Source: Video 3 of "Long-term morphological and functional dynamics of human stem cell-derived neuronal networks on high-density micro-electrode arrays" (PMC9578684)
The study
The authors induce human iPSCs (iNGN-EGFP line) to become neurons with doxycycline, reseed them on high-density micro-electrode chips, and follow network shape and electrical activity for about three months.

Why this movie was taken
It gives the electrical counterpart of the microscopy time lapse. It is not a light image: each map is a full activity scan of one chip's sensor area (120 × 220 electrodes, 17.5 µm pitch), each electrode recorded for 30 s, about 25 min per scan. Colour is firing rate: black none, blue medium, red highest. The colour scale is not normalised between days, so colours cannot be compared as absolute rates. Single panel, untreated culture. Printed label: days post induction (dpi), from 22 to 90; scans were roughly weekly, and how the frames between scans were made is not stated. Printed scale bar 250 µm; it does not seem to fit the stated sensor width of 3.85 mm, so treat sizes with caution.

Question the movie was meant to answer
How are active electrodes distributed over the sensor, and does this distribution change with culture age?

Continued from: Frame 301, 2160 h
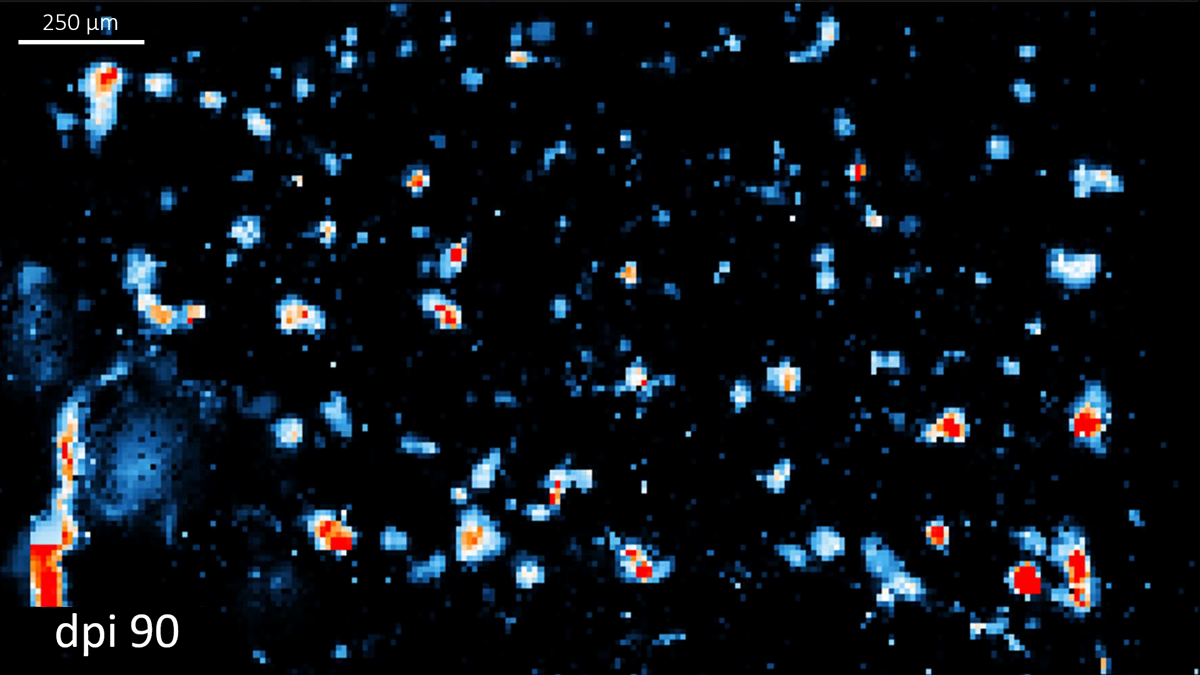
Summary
Human iPSC-derived neurons fire when voltage-gated sodium channels open, and nearby electrodes count the resulting extracellular spikes. At dpi 22 (528 h), firing sites are small and scattered over the whole sensor. By dpi 36 many isolated sites are quiet, and by dpi 42 (974 h, still blending in) patches several electrodes wide appear, mostly in the left two-fifths, while the left margin empties. Through dpi 49–63 (to 1578 h), neighbouring sites fuse and round up into separated foci, many with fast cores and slower rims. The companion EGFP time lapse, whose clumps line up with these foci, shows neurons drawing together and border bundles moving inward, probably under neurite tension. Some sites fall silent although their clumps remain, and the lower right, slow at dpi 49–55, becomes strongly active by dpi 63. From dpi 63 many foci stay in place, with further local mergers. From dpi 76, broad diffuse firing occupies the lower-left edge, where EGFP shows a dense cell sheet invading from the corner. The field reorganises by dpi 83, then becomes rounder beside a fast streak by dpi 90 (2160 h), while the sheet keeps spreading.

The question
The movie answers this clearly for layout. Active electrodes are scattered, mostly singly or in small groups, at 528 h. They include broader patches by 974 h and form compact clusters separated by quieter gaps by 1578 h. At 1915 and 2160 h that clustered pattern persists, with a new diffuse region at the left edge. Small sites remain throughout, so the change is incomplete. The answer is only partial for cause and amount: the map alone shows no cell bodies, although the EGFP movie supports clumping; one untreated culture gives no replication, and the unnormalised scale rules out comparing rates between ages. Blended frames, including 974, 1578, 1757, 1915 and 2078 h, cannot time the changes between scans.

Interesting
First, the network contracts inward from its border. The left, right and lower EGFP bundles move roughly 10–16 electrodes (180–280 µm) inward between dpi 28 and 55, then nearly settle. Two right-edge pairs of firing sites, separate at 1578 h, are nearly touching at 1915 h and joined at 2160 h, and their clumps touch in EGFP. The movement is clear, but the force is not: a myosin inhibitor, or cutting a bundle by laser, would test tension.

Second, firing and clump presence come apart. A fast patch at dpi 42 is nearly silent by dpi 49 although its EGFP clump remains, and right-border clumps present by dpi 55 become strongly active only by dpi 63. Changes in contact with the chip or in excitability could cause this. Spike sorting across scans with impedance measurement or calcium imaging would separate them.

Third, the invading sheet is nearly silent at dpi 69, yet diffuse firing appears inside it once it reaches the border bundle at dpi 76. It may be unconverted, proliferating cells that overrun neurons and lift them off the electrodes. Confidence is low, because no marker identifies the sheet and the dpi 90 streak joins a straight-edged, artefact-like block. Staining for pluripotency, proliferation and neuronal markers, with raw traces and tetrodotoxin, would identify the cells and separate spikes from noise.

